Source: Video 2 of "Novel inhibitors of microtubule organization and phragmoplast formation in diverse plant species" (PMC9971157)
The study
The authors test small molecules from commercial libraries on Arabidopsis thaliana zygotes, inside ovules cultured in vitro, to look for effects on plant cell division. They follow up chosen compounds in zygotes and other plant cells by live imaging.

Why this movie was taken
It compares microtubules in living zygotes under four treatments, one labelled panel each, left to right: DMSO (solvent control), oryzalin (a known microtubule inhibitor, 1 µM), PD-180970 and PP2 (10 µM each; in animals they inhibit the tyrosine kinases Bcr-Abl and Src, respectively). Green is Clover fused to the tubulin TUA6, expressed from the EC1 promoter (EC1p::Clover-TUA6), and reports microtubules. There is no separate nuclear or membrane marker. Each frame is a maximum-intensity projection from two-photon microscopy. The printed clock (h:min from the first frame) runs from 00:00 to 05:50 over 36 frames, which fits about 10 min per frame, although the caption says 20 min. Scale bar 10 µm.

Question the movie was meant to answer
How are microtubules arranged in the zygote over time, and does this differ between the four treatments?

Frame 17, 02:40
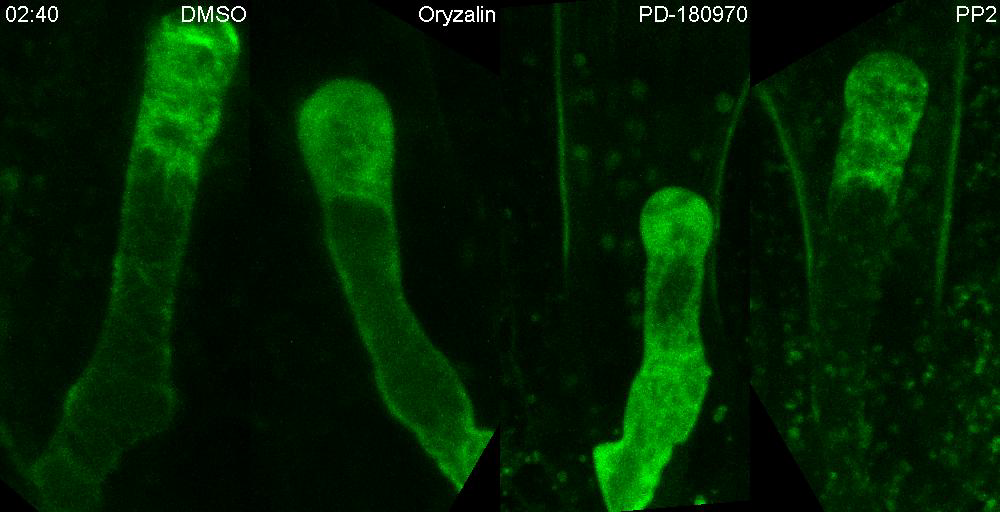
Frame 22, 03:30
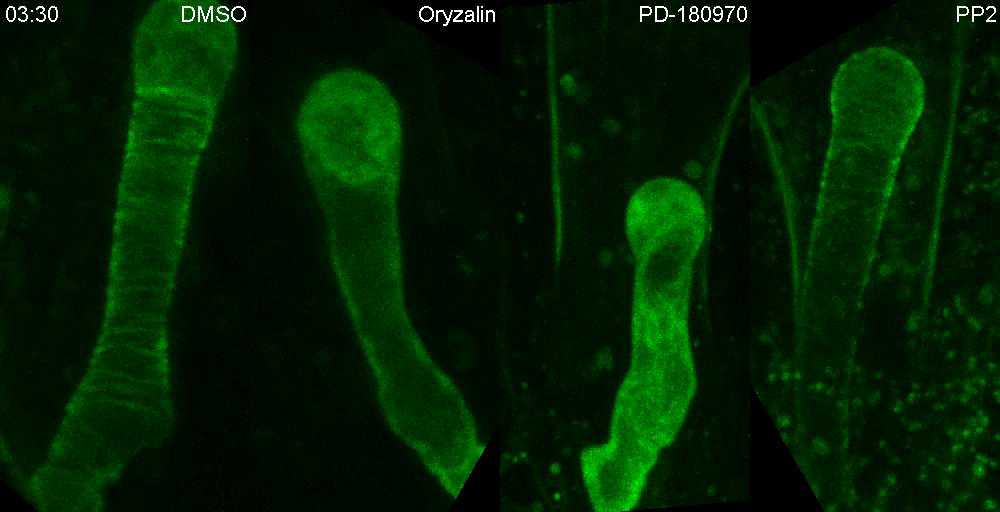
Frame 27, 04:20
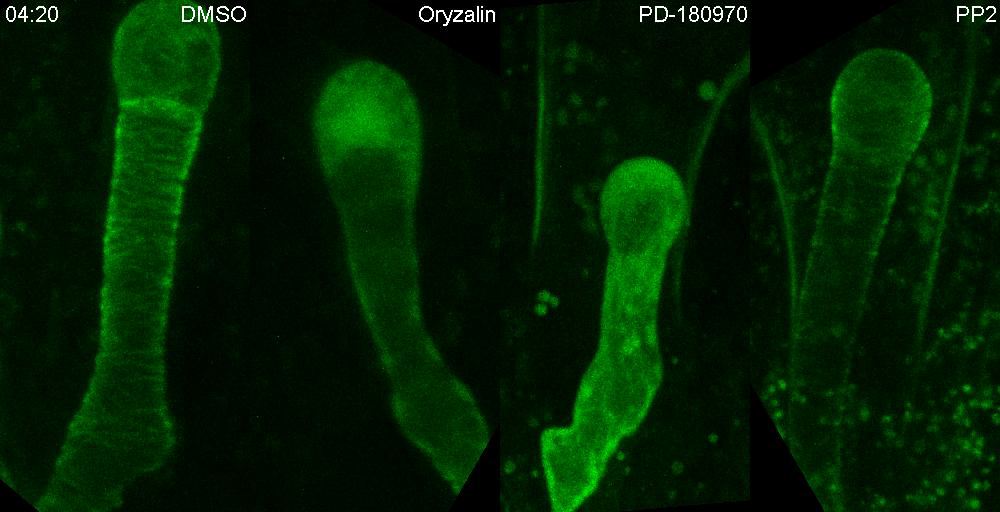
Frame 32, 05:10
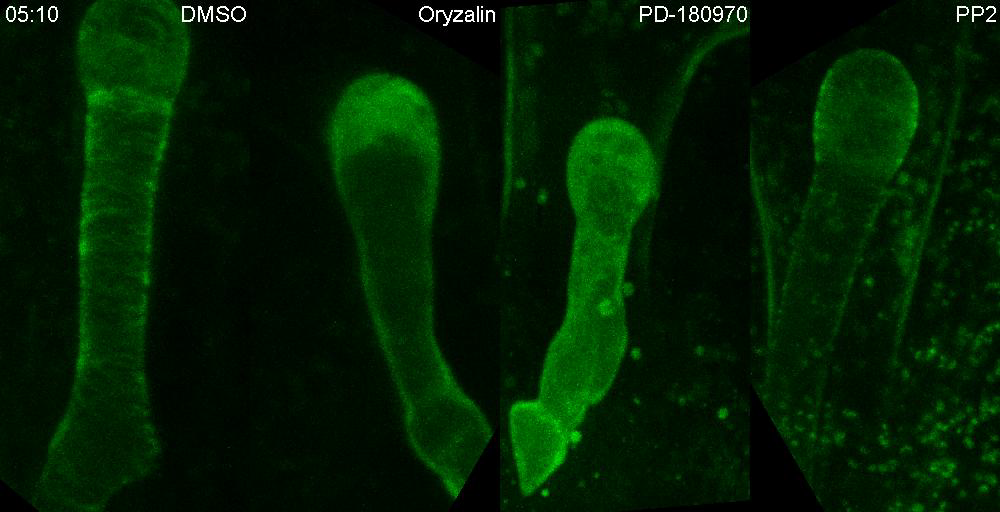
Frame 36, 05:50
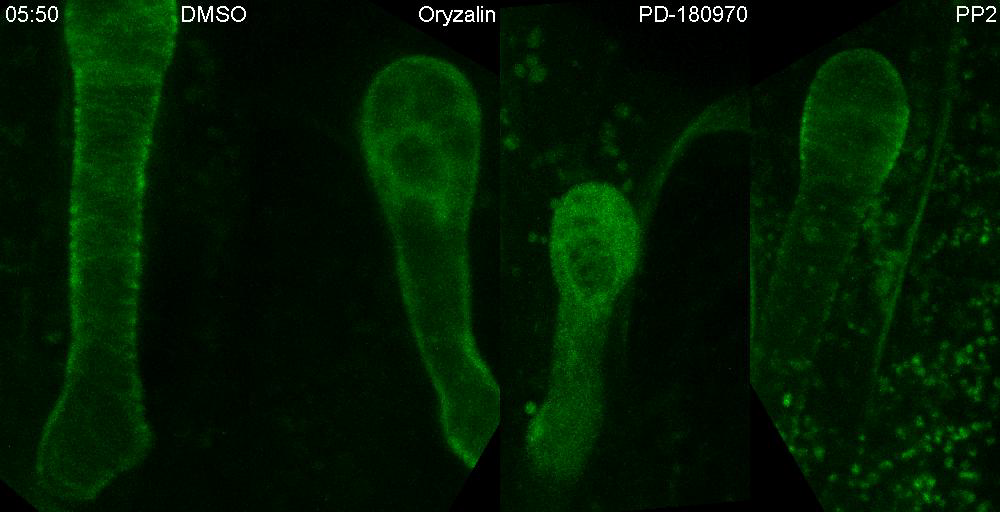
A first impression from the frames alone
PP2 zygote builds an axial division array, then returns to an interphase-like array with no visible phragmoplast plate or cross wall. Seen: the cortical band is present at 02:20, a two-lobed axial array at 02:30 and cortical-type filaments at 02:40. In DMSO, a transverse phragmoplast nearly spans the cell at 02:30 and leaves a lasting tubulin line from 02:50. PP2 never shows either, and its whole division phase fits inside two frame intervals, against up to three in DMSO. Known: phragmoplast microtubules normally form between separating chromatids and guide the cell plate. Inference: PP2 may spare spindle assembly but impair conversion of the late spindle into an expanding phragmoplast, or let the cell leave mitosis too early. Plants lack clear Src orthologues, so the target would be another plant kinase or an off-target protein. The interval could hide a short-lived phragmoplast, and this is one cell.

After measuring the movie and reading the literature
PP2 lets plant zygotes separate nuclei, not divide
In one plant zygote treated with the kinase inhibitor PP2 a division spindle forms, but the microtubule structure that builds the new wall is never seen and the cell returns to a resting-type array without a cross wall; the source paper already reports this.

A plant cell divides by turning the remains of its spindle into a phragmoplast, a microtubule disc that delivers material for a new wall. The first reader saw that the PP2-treated zygote builds an axial array but shows no phragmoplast and no cross line.

The observation holds in 1 of 1 PP2 zygote. The cortical band lasts to frame 15; frame 16 has a two-lobed axial array with a waist; frame 17 has cortical-type filaments only. The 1 DMSO zygote goes from axial spindle (15) to a transverse array across most of the cell (16), then keeps a tubulin line. The line stays at nearly the same place in frames 18-33, while the strongest PP2 peak wanders. Against this, single-frame contrasts overlap in a second test, and PP2 frame 18 has one arc as strong as the line, gone by frame 19. Only persistence separates the two.

The duration claim fails. Figure 1 prints frame 16 as 05:00, so steps are 20 minutes and the movie clock seems halved. One bright frame against two gives overlapping ranges.

Other movies support failed conversion. In Video 1 a PP2 zygote separates its chromatin on about the DMSO schedule, makes no plate, and the nuclei rejoin. In Video 3, 2 of 2 PP2 tobacco cells followed end with paired nuclei and no plate, after spindles that were not short-lived. In Videos 4 and 5, 1 of 1 PP2 cell each lacks the expanding ring of the control. These count against early mitotic exit, though the post-anaphase array fades sooner in Video 4 and not clearly in Video 5.

What is untested: no PP2 zygote was imaged with tubulin, chromatin and membrane together, and the gap between frames 16 and 17 could hide a brief phragmoplast. The likeness of frame 16 to the lobed tobacco stage is inference from one saturated frame.

The finding is not new. The paper says of this movie that only phragmoplasts were lost, shows this cell in Fig 1K and makes it a headline; moss and tobacco panels agree. It also discusses Src, Kinesin-12 and TIO. A 2026 paper reports a similar failure after TIO loss and suggests TIO as the PP2 target. That target is unproven, and a phosphomimic kinesin does not resist PP2.

Verdict: real, mainly correctly read, and fully reported by the authors.

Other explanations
1. A phragmoplast formed and vanished between frames 16 and 17 (about 6%): the 20-min gap could hide a short one. Against: no lasting line, no plate and rejoining nuclei in V1. A small abortive one is likely, since a central bundle is seen in BY-2.
2. Early exit from mitosis as main cause (about 3%): in V1 chromatin is condensed for two frames before separating in both PP2 and DMSO (one cell each, 10-min sampling), and PP2 spindles in V3 are not short-lived, about frames 12-20 or longer. For it: the PP2 array fades sooner after anaphase than the control in V4; but in V5 it is still diffusely bright at the last frame, 21 min.
3. Focus, bleaching or projection hiding a line (about 1%): cortical filaments stay visible after frame 17; contrast is poor in late frames.
4. Chance failure unrelated to PP2: unlikely given the paper's 100% arrest (n=78) against 0% (n=132) in DMSO; those are fixed-time counts, not counts of phragmoplasts.

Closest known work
PMC9971157 (source, opened): same cell, same conclusion. PMC13323771 (EMBO J 2026, opened): loss of TIO kinase in Arabidopsis roots; 20 of 45 divisions failed to form a recognisable phragmoplast, initials dissolving into an amorphous central network with bi- or multinucleate cells; authors call PP2 'strikingly similar' and suggest PP2 may block TIO. Differs: genetic, roots. PMC6747500 (review, opened): kin12a kin12b microspores lack a functional bipolar phragmoplast while somatic cells divide. Left as new: nothing beyond the clock and label mismatches.

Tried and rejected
Ridge contrast in single frames did not separate the panels; persistence of position did. Duration of the bright array was dropped because sampling ranges overlap. The PP2 frame-18 arc was considered as a plate remnant and judged transient and curved around a dark body, without a nuclear marker to prove it. Thresholded V4 and V5 brightness gives only rough timing and disagrees between the two cells. V9 overview was too small to score.

